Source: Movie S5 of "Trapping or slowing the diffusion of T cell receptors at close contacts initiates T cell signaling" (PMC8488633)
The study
The authors attach Fab fragments of an anti-CD3ε antibody, or peptide/MHC ligands, to TCRs to change where receptors sit and how they move where T cells touch a glass-supported lipid bilayer (SLB), a mimic of an antigen-presenting cell. They then test the effect on early signalling.

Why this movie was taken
It is one of three time-lapses comparing Fab versions. Live Jurkat T cells carry UFabROH6, a Fab lengthened with the CD45RO extracellular region and given a His tag that can bind nickel lipids in the SLB. Left, green: TCR (TMR-labelled Fab). Middle, blue: CD58 on the SLB (Alexa 488), the ligand of T cell CD2, used to promote close contacts. Right, red: ICAM-1 on the SLB (Alexa 647). The main cell is central; two neighbours below are partly cut off. The interface was imaged at 0.5 Hz; the clock (min:s) runs 00:00 to 19:56. Channels are bleach-corrected and noise-filtered. Scale bar probably 5 µm (stated for the companion movies).

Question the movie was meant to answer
How do TCR, CD58 and ICAM-1 distributions and the cell's footprint change, if at all, after the cell meets the bilayer?

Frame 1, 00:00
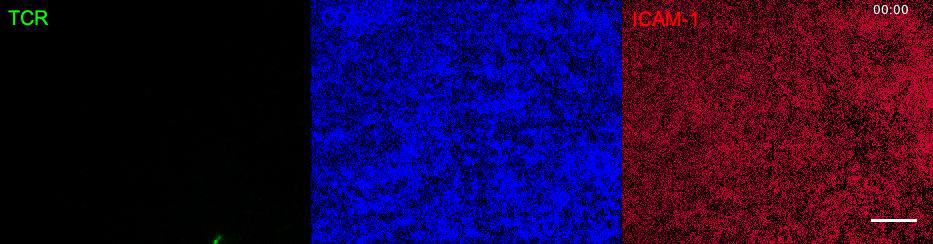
The bilayer is still bare where the main Jurkat cell will land, so this frame gives the resting state of the artificial antigen-presenting surface. CD58 and ICAM-1 both extend across the field with no cell-shaped enrichment or gap, as expected if no receptors are yet trapping or excluding them; their grain is probably mostly noise at low signal. TCR-bound Fab is missing from the centre, and only a small spot at the lower edge suggests that a neighbouring cell is just touching down.

In T cells generally, CD2 binding CD58 holds the membranes about 13-15 nm apart, close to the span of TCR-pMHC. The bulky phosphatase CD45 tends to be squeezed out of such contacts, which favours phosphorylation of TCRs left inside. LFA-1 binding ICAM-1 spans a wider gap, up to about 40 nm, and supports adhesion and spreading.

Here the Fab adds a CD45RO-length spacer to the TCR, and its His tag can tether that receptor to the bilayer. The experiment asks where such elongated, anchored TCRs settle relative to CD58 close contacts and ICAM-1 adhesions, and whether the cell spreads. If size governs sorting, TCR should probably avoid CD58-rich zones, but nothing here tests that yet.

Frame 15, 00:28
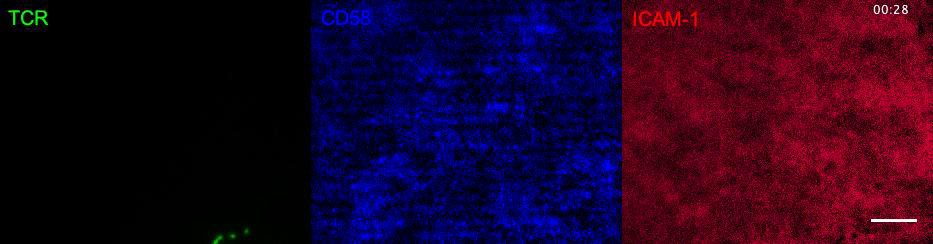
The neighbouring cell at the lower edge is making its first footholds on the bilayer, as a row of separate points rather than a continuous sheet. By 00:10 two faint TCR spots have joined the original one, roughly 1.5 µm apart if the bar is 5 µm. They are clearer by 00:14, then stay nearly in place to 00:28. T cells in other studies first probe surfaces with narrow microvilli (PMC11969063), so these are probably protrusion tips. Their persistence would fit His-tagged Fab catching nickel lipids, but CD2 or LFA-1 adhesion could hold them equally well.

ICAM-1 is already thinned at these points: small, shallow gaps match the TCR spots within the first half minute, so anchored TCRs begin excluding ICAM-1 almost as soon as they gather. CD58 shows no enrichment above its grain, so CD2 capture is not needed to explain these first gaps, although weak capture would be missed. The main cell has not landed. The early, field-wide drop in CD58 signal has no cell-shaped pattern and probably reflects the noise filter settling, not ligand loss.

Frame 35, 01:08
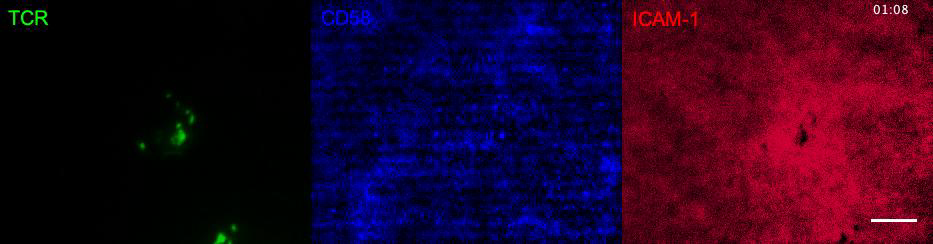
The main Jurkat cell has landed, and its anchored TCRs are gathering at separate footholds that exclude ICAM-1. A faint TCR patch appears by 00:42 and resolves into brightening spots. By 00:54 an ICAM-1 gap opens under the strongest cluster, then deepens, and smaller gaps form beneath other TCR spots. The neighbour's growing clusters keep their own gaps, which deepen with TCR, so this is not peculiar to one cell.

The spots probably grow as His-tagged Fab binds nickel lipids and traps diffusing TCRs. ICAM-1 could be pushed out because the tethered gap is too narrow for LFA-1–ICAM-1, because the long Fabs crowd the bilayer, or because they compete for nickel lipids if ICAM-1 is also His-tagged.

Around the footholds, ICAM-1 brightens in a broad halo, consistent with LFA-1 capturing it, although stray light from the arriving cell could contribute. CD58 shows no clear matching enrichment or gap yet, so exclusion of ICAM-1 is detectable before capture of CD58.

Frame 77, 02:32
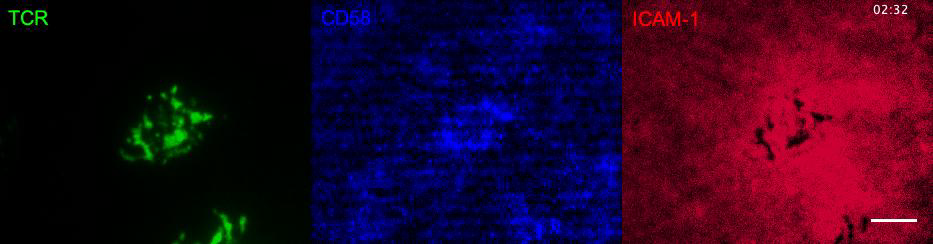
The main cell is now capturing CD58 beneath itself, suggesting that CD2-dependent close contacts form within the first minute after the TCR footholds. CD58 rises above its grain at the earliest TCR clusters by about 01:15, some 30 s after TCR first appeared and 20 s after the first ICAM-1 gap. A cell-scale patch follows by about 01:30 and strengthens to 02:32. CD2 probably traps mobile CD58 diffusing in from the surrounding bilayer.

Meanwhile anchored TCRs lengthen into streaks, new clusters fill in between them, and the bright TCR area widens from about 7 to 11 µm if the bar is 5 µm. The peripheral spot grows into a streak with its own ICAM-1 gap, so exclusion follows TCR gathering.

CD58 enrichment follows TCR at the scale of single clusters, about half a micrometre, not just at cell scale. Elongated but anchored TCRs therefore share close contacts rather than being pushed to their borders, although nanometre-scale sorting inside a cluster would not show. CD58 gain where ICAM-1 has gaps favours a narrow cleft over general crowding.

The ICAM-1 halo extends well beyond the TCR zone toward the neighbour, so it is weak evidence for LFA-1 capture by this cell.

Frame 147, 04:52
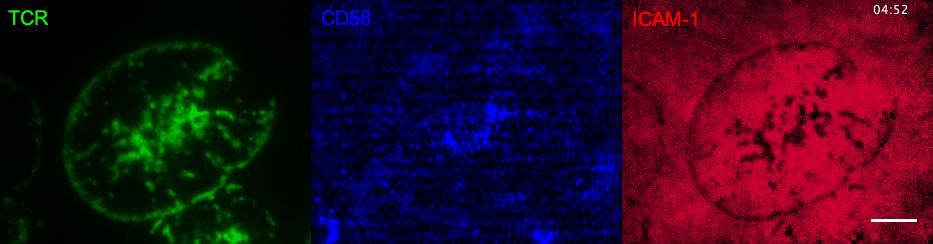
The main cell is now spreading, most likely through actin polymerisation pushing its margin outward, and anchored TCRs mark the advancing edge. The TCR-marked footprint widens from about 11 to 23 µm if the bar is 5 µm. The flank facing a neighbour at the far side keeps advancing at about 2.6 µm/min, while the free flank slows after about 04:00. TCR arcs appear at the edge by 03:42 and become a nearly complete rim by 04:28, still open at a notch on one side. Because the rim keeps moving outward, it is probably renewed as fresh membrane meets the bilayer or carried along with the edge. Streaks aligned toward the centre suggest inward transport by actin flow.

By about 04:34 the rim meets the TCR-studded edge of the neighbour below and runs straight along it, so spreading there is becoming a cell-cell border.

A thin ICAM-1 gap follows this rim and that of the far-side neighbour, extending exclusion to newly gathered TCRs. ICAM-1 between the gaps is now about twice as bright as in free bilayer and is brighter just inside much of the rim than outside, which strengthens the case for LFA-1 capture.

CD58 stays enriched centrally over the densest TCR clusters, with only a faint trace along the peripheral TCR. Close contacts therefore seem concentrated in the older, central zone.

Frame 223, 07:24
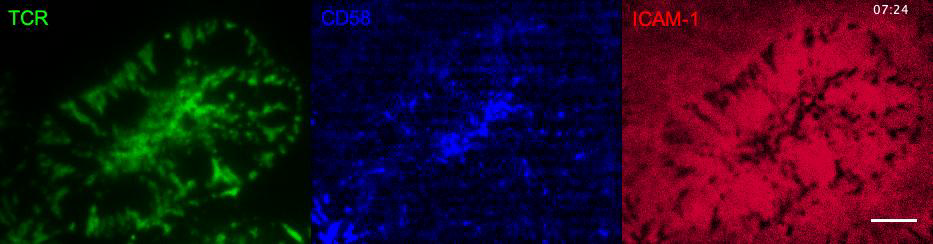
The main cell finishes spreading as it runs into its neighbours, then begins inward reorganisation, probably as actin flow and myosin pulling outpace protrusion. Its footprint lengthens from about 23 to 29 µm if the bar is 5 µm, mostly before 06:34. Along the border with the neighbour below, the rim stops advancing. At the far-side neighbour the two TCR-lined edges nearly touch at about 06:05, and that neighbour's edge then withdraws about 3 µm in a little over a minute, as if pushed or repelled. The main cell's free flank draws back 2-3 µm from the same time, so contact alone cannot explain retraction.

There and along the opposite flank, the continuous TCR rim breaks into inward-pointing streaks, clear by 06:34. Each prominent streak keeps its ICAM-1 gap, with bright ICAM-1 between them, so exclusion follows the TCRs rather than the cell edge.

Centrally, TCR spots merge into an elongated, branched band, joined to a seam where the notch narrows. CD58 condenses along much of this band, over ICAM-1-poor ground. Fainter CD58 also lies along the peripheral TCR rim, an arc on the free flank visible by about 05:40, and begins moving inward with the streaks. Outer TCR contacts thus capture CD58 too, but weakly, perhaps because they are young.

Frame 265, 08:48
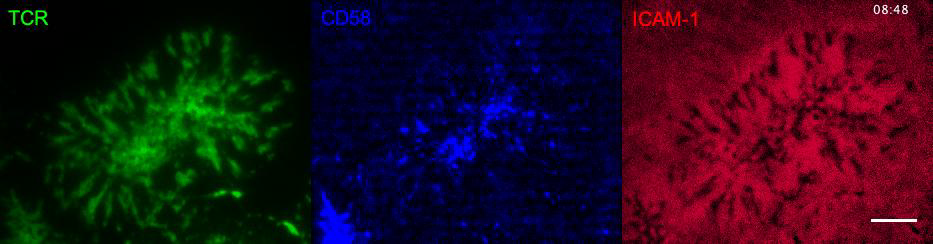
The main cell has moved from patchy flank withdrawal to inward transport around almost its whole margin, probably because actin flow and myosin pulling now exceed protrusion. The TCR-dotted rim at its far end, the last part still resembling a spreading edge, is replaced by inward-pointing streaks between about 07:52 and 08:20. TCR streaks travel inward at about 1.5-2.5 µm/min if the bar is 5 µm, while the margin draws in by only 1-2 µm, so TCRs are reorganised more than the footprint shrinks. In other Jurkat cells on anti-CD3 bilayers, actin flows inward at about 5 µm/min on average and slows where TCR clusters are held back (PMC2912367). Slower TCRs would fit slipping against that flow while anchored to the bilayer.

ICAM-1 gaps lengthen with these streaks, dividing its bright regions into narrower radial strips. LFA-1 adhesions probably persist between TCR tracks.

CD58 is carried inward along the same tracks. The faint peripheral CD58 moves toward the centre at about 2 µm/min and appears as spots and short streaks around the existing two-part core, so this scatter is new arrival rather than loosening. The lower-left neighbour likewise accumulates a dense, spiky CD58 patch where TCR and ICAM-1 gaps also strengthen. Both cells argue against strong TCR–CD58 segregation at this resolution.

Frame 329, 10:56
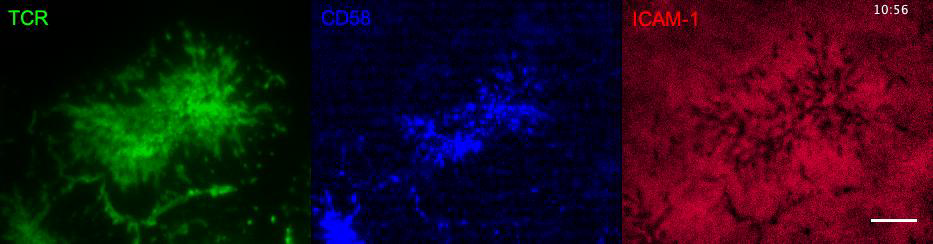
The main cell is now gathering its TCRs inward, probably because actomyosin pull and retrograde actin flow outweigh bilayer anchorage. Peripheral TCR streaks shorten steadily, and by 10:14 the separate tracks on the lower-left flank have largely merged into a dense, fibrous central zone. The long axis of the bright TCR zone falls from roughly 27 to 24 µm if the bar is 5 µm. The footprint shrinks less than this suggests, because weak diffuse TCR signal and scattered spots still cover the far flank where the rim had been.

Many outer ICAM-1 gaps fade as TCRs leave, showing that exclusion is reversible. The centre remains finely perforated rather than becoming one ICAM-1-free disc, so narrow TCR contacts probably still interleave with wider ones.

CD58 spots keep arriving from the periphery: a side cluster grows from about 09:10, and the clumps link into a broader band along the dense TCR zone. CD2 capture therefore follows central consolidation.

Below, thin TCR lines with their own ICAM-1 gaps now mark the borders with the two lower neighbours and meet at a three-way junction by about 10:20. The lower-left neighbour's edge moves in behind the main cell's withdrawing TCRs. Which cell's TCRs line each border cannot be told. A short row of CD58 beads appears along one border by about 10:00.

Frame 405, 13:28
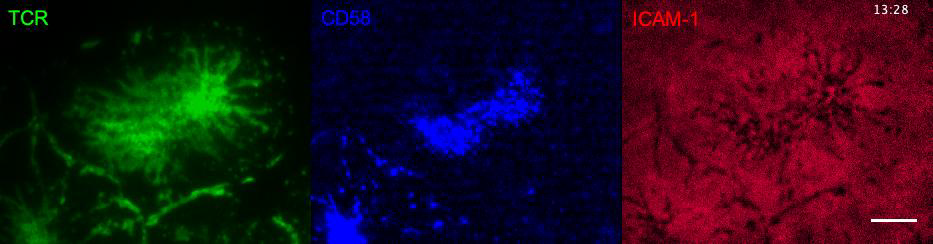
The main cell is consolidating its contact around two centres while its free flank starts to spread again. Its anchored TCRs concentrate into a bright focus at one end with spoke-like streaks converging on it, while the opposite lobe stays broader and fainter. This aster suggests actin flow and motor pulling converging there, although actin itself is not imaged.

CD58 is gathered in parallel: scattered spots fill in and merge into two dense lobes joined by a bridge. Their total area stops growing by about 11:30, and both then brighten. CD2–CD58 complexes are probably carried inward while new CD58 is captured. One lobe coincides with the TCR focus, but the other is at least as strong where TCR is dimmer, so CD58 capture does not simply scale with TCR density.

On the free flank, dim diffuse TCR and thin TCR dashes parallel to the edge return outside the streaks, most clearly by 12:30. The cell is probably sending out a second, thinner lamellipodium while its core contracts.

ICAM-1 gaps cluster at the same two centres but remain perforations. ICAM-1 between gaps has dimmed from about 2.2 to 1.7 times free bilayer since the end of spreading, so some LFA-1 adhesion is probably being released.

Beaded CD58 lines multiply near the lower-left neighbour's thin TCR tracks from about 11:46, so its capture is not restricted to cell centres.

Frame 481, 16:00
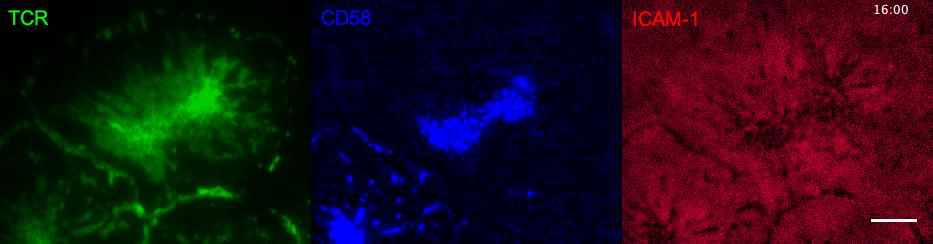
The main cell's contact is settling: its two-centred CD2-CD58 zone keeps its place for 2.5 minutes but tightens. Both CD58 lobes keep their positions and brightness while their combined area falls by about 15%, mainly by trimming at the edges. A nearly stable patch does not show whether its molecules are exchanging.

TCR is still moving inward on the lower-left side, where the dim outer fringe pulls in and the dense signal narrows toward the CD58 band. The aster's spokes look less crisp, and the contrast of the central ICAM-1 gaps falls by about a third, while noise in the free bilayer does not change. Some central contacts may be widening or becoming finer than the microscope resolves, although a small focus change could contribute.

The lower-left neighbour is still spreading. Its TCR-lined edge straightens, lengthens and advances about 0.5-2 µm, if the bar is 5 µm, toward the main cell's flank, with its ICAM-1 gap moving alongside. CD58 beads at this edge move outward with it, supporting a narrow cleft there. A bead farther back instead drifts about 0.7 µm toward the neighbour's centre, and older TCR tracks drift back too. New contacts therefore probably form at the edge and are then left to inward actin flow.

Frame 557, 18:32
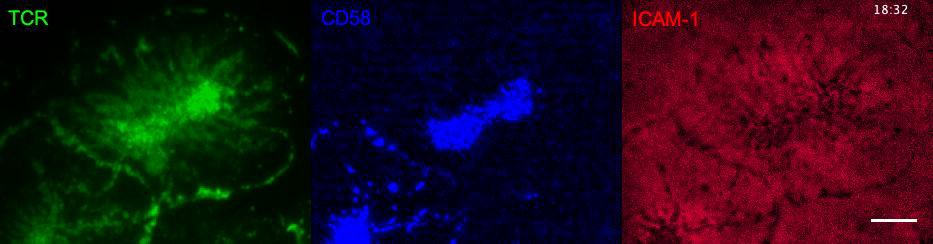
The main cell keeps its two-centred TCR-CD58 core while its outer margin stays active. Its CD58 lobes only tighten slightly, mainly by trimming at the lower-left end. The central ICAM-1 perforations stay weak until about 18:00 and then recover only part of their contrast, as TCR spokes become crisper.

A thin TCR line now runs from the three-way junction below the cell around its far flank, clearer from about 17:42 and faintly matched by an ICAM-1 gap. Because it curves around the main cell, it is probably that cell's own lamellipodial edge. Together with edge-parallel TCR dashes on the free flank, it shows that the cell is still widely spread, with most TCRs gathered well inside its margin. From about 17:00 some of the free-flank dashes turn into streaks that move inward at about 1.3 µm/min, if the bar is 5 µm. The spread margin is thus still collecting TCRs and feeding them toward the centre.

The lower-left neighbour's edge advances about another 0.5-1 µm, and CD58 beads extend along it by 18:32. Beads farther back drift roughly 1 µm toward its centre, suggesting that CD2-CD58 contacts form at the edge and then ride slow inward actin flow.

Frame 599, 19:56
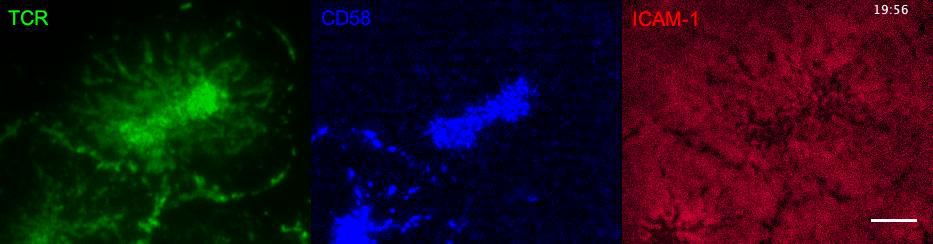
The main cell ends the movie holding a stable, two-centred TCR-CD58 core inside a wider, thinly TCR-marked margin. Its CD58 lobes barely change in position or extent, the TCR focus persists, and ICAM-1 stays finely perforated at both centres, so capture and inward transport probably roughly balance loss there. The extra raggedness in the last frame may come from filtering.

The lower-left neighbour is still adding contacts. Dim CD58 beads become distinct near the three-way junction by 19:56, beside its TCR-lined, ICAM-1-poor edge. One bead behind that edge drifts about 1 µm toward its centre (if the bar is 5 µm), while others barely move, so any actin-driven transport is uneven, perhaps because bead anchorage differs.

The opening size-sorting prediction, that these elongated TCRs would avoid CD58 contacts, fails at this resolution: TCR and CD58 are enriched together, both across the core and at the scale of small clusters. TCRs have excluded ICAM-1 from first footholds to late core, although the match between individual TCR features and gaps is looser now than during spreading. Nanoscale separation and signalling remain untested here.

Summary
Jurkat T cells build this contact by trapping mobile ligands and moving bound receptors inward. The main cell's TCRs, bound by elongated Fabs that can tether to the bilayer, first gather at separate footholds (00:42-01:08), and ICAM-1 gaps open beneath them. CD58 follows at the same clusters from about 01:15, consistent with CD2 forming close contacts. The cell then spreads with a TCR-lined rim until about 06:30, meeting the neighbour below at about 04:34 and a far-side neighbour, which withdraws, at about 06:05. ICAM-1 under the cell reaches about twice its free-bilayer level, suggesting LFA-1 capture, then declines to about 1.5 times. From about 06:10 to 08:48 the rim becomes inward-pointing streaks, each with an ICAM-1 gap. TCR and fainter CD58 move inward together at about 2 µm/min, probably driven by actin flow and myosin. They form a dense TCR zone with two connected CD58 lobes (08:48-13:28). This core persists to 19:56, its CD58 area shrinking by about a quarter, while the free flank spreads again and a thin TCR line outlines the cell. Actin, myosin, CD2 and LFA-1 were not imaged, so their roles are inferred.

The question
Largely answered for this cell. TCR moves from footholds (02:32) to a spread radial array (08:48), then a dense core with a fainter fringe (13:28, 19:56). CD58 goes from no cell-shaped pattern (00:00) to a central patch plus faint peripheral capture, then inward-moving spots and a two-lobed band. It is enriched with TCR throughout, even at the scale of small clusters. ICAM-1 is excluded along TCR clusters and streaks, ending as a finely perforated centre rather than one cleared disc. The TCR-marked footprint grows to about 29 µm if the bar is 5 µm, then the bright zone contracts to about 24 µm. The footprint itself shrinks less, because a thin TCR-marked margin remains or returns. In the companion movies, one main cell each, short untethered Fab also overlaps CD58, whereas long untethered Fab is depleted from it. Tethering therefore probably holds long TCRs in close contacts. Nanoscale mixing and signalling cannot be judged here.

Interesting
1. ICAM-1 gaps follow TCRs from the first footholds, before CD58 is detectable, and fade in places TCRs leave. In both untethered companion cells the gaps follow CD58, and long untethered TCRs do not sit in them. A CD2–CD58 cleft can therefore exclude ICAM-1, and anchoring seems to let TCRs do so too. Fab crowding or, if ICAM-1 is His-tagged, competition for nickel lipids could contribute. Confidence in the association is high; in the cause, low. Test with inert bilayer probes of different heights and another ICAM-1 anchor.

2. The main cell forms two CD58 lobes of similar strength, but TCR is brighter at one. Actin flow may converge at two sites, with CD2 capture not simply proportional to TCR density. Confidence in the pattern is high; in the mechanism, low, from one cell. Image F-actin and myosin in many cells, inhibit myosin, and bleach one lobe to measure exchange.

3. CD58 is captured at TCR-lined edges and then travels inward in both the main cell (05:40-10:56) and its lower-left neighbour (13:28-19:56), but about five times more slowly in the neighbour. Contact stage, bilayer anchorage or the cell-cell border might set the speed. Confidence in the edge-to-centre transport is high in the main cell and moderate in the neighbour; in the reason for the difference, low. Label CD2 and actin, and compare isolated with touching cells, aligned by landing time.

